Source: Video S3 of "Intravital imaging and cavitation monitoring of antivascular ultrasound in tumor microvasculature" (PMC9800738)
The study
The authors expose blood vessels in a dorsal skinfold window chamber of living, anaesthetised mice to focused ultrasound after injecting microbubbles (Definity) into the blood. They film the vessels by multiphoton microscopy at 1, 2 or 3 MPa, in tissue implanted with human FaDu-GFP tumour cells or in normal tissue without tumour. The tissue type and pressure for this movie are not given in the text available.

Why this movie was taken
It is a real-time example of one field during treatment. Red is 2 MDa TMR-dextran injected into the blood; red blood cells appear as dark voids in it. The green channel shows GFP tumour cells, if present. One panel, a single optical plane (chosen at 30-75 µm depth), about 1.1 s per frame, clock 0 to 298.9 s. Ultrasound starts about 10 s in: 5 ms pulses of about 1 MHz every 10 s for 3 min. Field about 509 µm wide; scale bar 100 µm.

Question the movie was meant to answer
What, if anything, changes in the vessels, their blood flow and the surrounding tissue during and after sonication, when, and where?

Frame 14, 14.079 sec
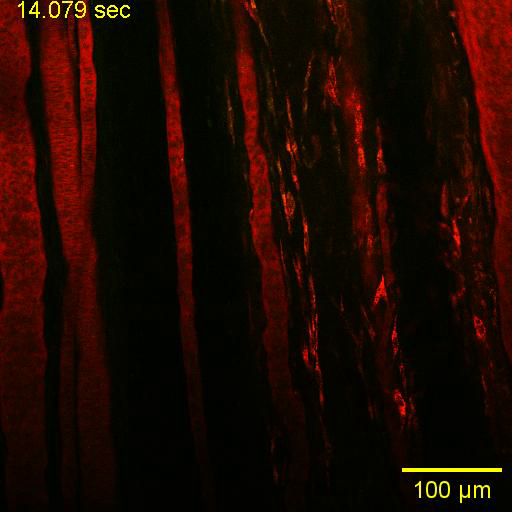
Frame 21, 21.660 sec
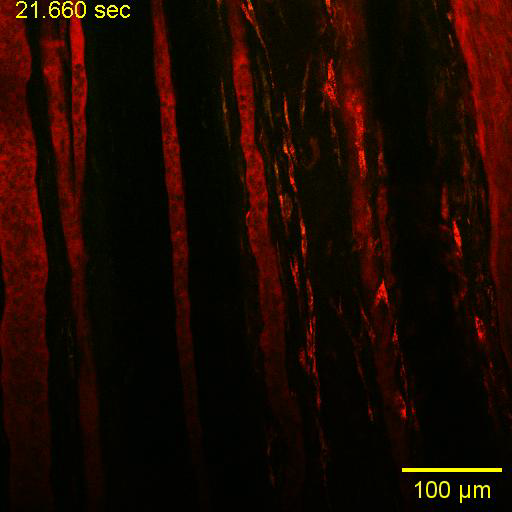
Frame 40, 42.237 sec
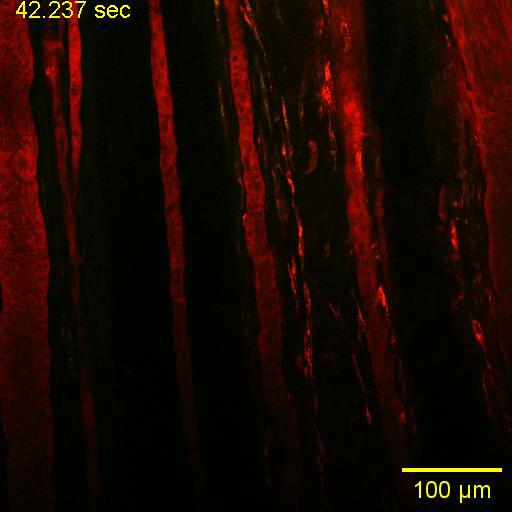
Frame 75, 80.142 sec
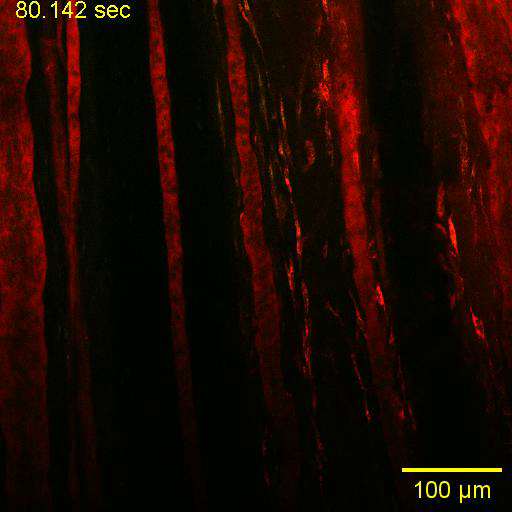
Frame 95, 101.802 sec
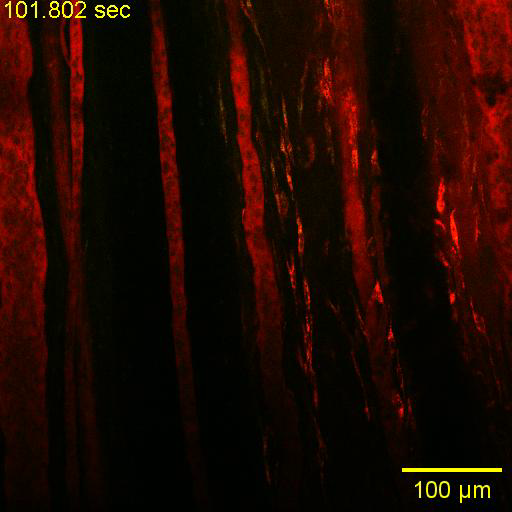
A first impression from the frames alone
One arteriole closes to about a third of its width, then relaxes while pulses continue. Seen: the arteriole narrows from about 30 to 8-12 µm by about 42 s, both above and below the crossing. It starts widening from about 60 s, reaches 16-18 µm at 124 s and about 24 µm at 299 s. The straight vessels keep their calibre throughout. Known: smooth muscle can contract within seconds of mechanical or depolarising stimuli. Inference: relaxation under an unchanged pulse train suggests vascular escape, dilator metabolites built up during low flow, or a weaker stimulus as circulating microbubbles are lost. Each of these would change how timing and dose are chosen.

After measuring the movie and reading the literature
Arteriole clamps after first ultrasound pulse, then half-relaxes
One 30 µm artery-like vessel shrinks to under a third of its width within about 12 s of the first ultrasound pulses and seems to reopen to about half its width from about 95 s; the paper already reports the closing, and its acoustic data suggest the bubbles were active mainly in the first pulse or two.

The tests that would settle this, a true diameter in depth, a run without ultrasound, this animal's cavitation trace and a muscle label, are not available. What follows rests on one vessel.

The claim is that an arteriole closes when ultrasound starts and relaxes while pulses continue. The closing is right. The vessel is 30 µm wide, begins to narrow at 12-13 s, is below 10 µm by 25 s and reaches about 8 µm near 55-60 s; below the crossing it does much the same. A single plane can mislead, so I looked at the surroundings. One wall stays put while the opposite wall travels about 21 pixels, and nearby tissue is drawn in: 20 pixels for the adjacent thin vessel, about 13 for the next, 5-7 in cells on the far right by 65 s. The neighbouring straight vessel stays sharp and unchanged. This looks like a vessel pulling its surroundings inward. Against it, the far-right large-vessel edge moved 12 pixels and overshot on return, so some motion is drift.

The reopening is right in part. It is clear only from about 97 s, later below the crossing, and reaches about 15.5 µm at 130 s and 18 µm at 157 s. The wall and neighbours move back too, which favours real relaxation. But the tissue's resemblance to its starting plane falls and returns together with the width, and the far-right patch does not return at all, so a plane change cannot be excluded as a contributor. The thin vessel did not regain its width. The later rise to 24 µm is defocus: edges blur twofold and signal drops to a third.

The interpretation leaned on an unchanged pulse train. At 2 MPa, the pressure of this movie, the paper says cavitation lasted one or two of eighteen bursts. The effective stimulus was probably over by about 20-30 s, and slow decay of a brief spasm is enough. Of the first reader's options, the weaker stimulus is favoured; escape and metabolites are not excluded. In Video 4, one measured vessel constricts, reopens and closes again at about 65 s before dilating, so later bursts or nearby disruption can still act. That is 1 of 3 other movies opened.

The paper already captions this constriction, counts such events, and appears to show this vessel in Fig. 2C. It does not mention this vessel's reopening in the text read, but captions the same sequence in Video 4. Ultrasound-induced spasm with recovery is also known in chick membrane vessels, over hours. What is left is one vessel's time course of a known event.

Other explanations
For the closing:
1. Plane shift or defocus as main cause, about 10%. For: plane similarity falls and returns with width, and signal halves. Against: edges sharpen slightly, the straight vessel keeps width and brightness, and the opposite wall and neighbours move in. As cause of the apparent late widening from 18 to 24 µm: about 95%.
2. Passive squeezing by leak or swelling on the right, about 12%. For: leakage and clot there in the caption, right large-vessel edge -12 px. Against: among the other patches displacement is largest beside the arteriole; the neighbouring straight vessel is not flattened; the right side keeps brightening while the arteriole reopens.
3. Emptying after upstream loss of flow, about 3%. For: lumen dims. Against: dimming follows narrowing (signal 107 at 23 s with width already 12).
For the relaxation:
4. Vascular escape or dilator metabolites, about 25%. Fits the delay and the dim lumen; nothing separates it from spontaneous spasm decay. Re-closure in one Video 4 vessel shows that that vessel was not refractory.
5. Plane returning, so that the reopening is only apparent, about 15%. For: similarity and width return together. Against: the opposite wall and neighbours move back as well.
Bubble depletion merges with the spent-stimulus account.

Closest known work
Nearest: PMC9800738 (source, opened). Same vessel's constriction captioned and apparently figured; Video S4 caption gives constriction then dilation. Left as new: only the diameter time course and the partial reopening of this one vessel.
PMC10945333 (opened, passages): chick membrane with bubbles and ultrasound; dilated at 1 s, constriction and/or dilation on a minute timescale. Differs: model; no trace like this in the passages read.
PMC9232457 (opened, passages): continuous ultrasound, chick membrane vasospasm to 57% of diameter at 8 min, resolving over 1-24 h. Differs: far slower.
PMC10405856 (opened, passages): review; flow returning 5-30 min after treatment, vasospasm suggested. Differs: perfusion, not diameter.
PMC10887035 (opened, passages): cites the source paper for constriction and dilation.

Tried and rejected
Late widths (after 150 s) rejected because edge slope halves and the straight vessel also changes. Patch similarity as proof that the plane returned: rejected as a discriminating test, because similarity and width covary and the far-right patch did not return. Thin-vessel tracking below the crossing rejected after about 60 s because the tracker jumped to the arteriole (centre 70 to 82). First Video 4 width script failed at 35-95 s; redone with local backgrounds and read against the kymograph; the second script fails where the lumen saturates, before 13 s and after 100 s. Vertical motion of the straight vessel ignored, as it is ambiguous along a straight tube. A possible extra step at 20-21 s, near the second burst, not pursued: one frame interval, no burst log. Brightening at about 200 s not pursued.

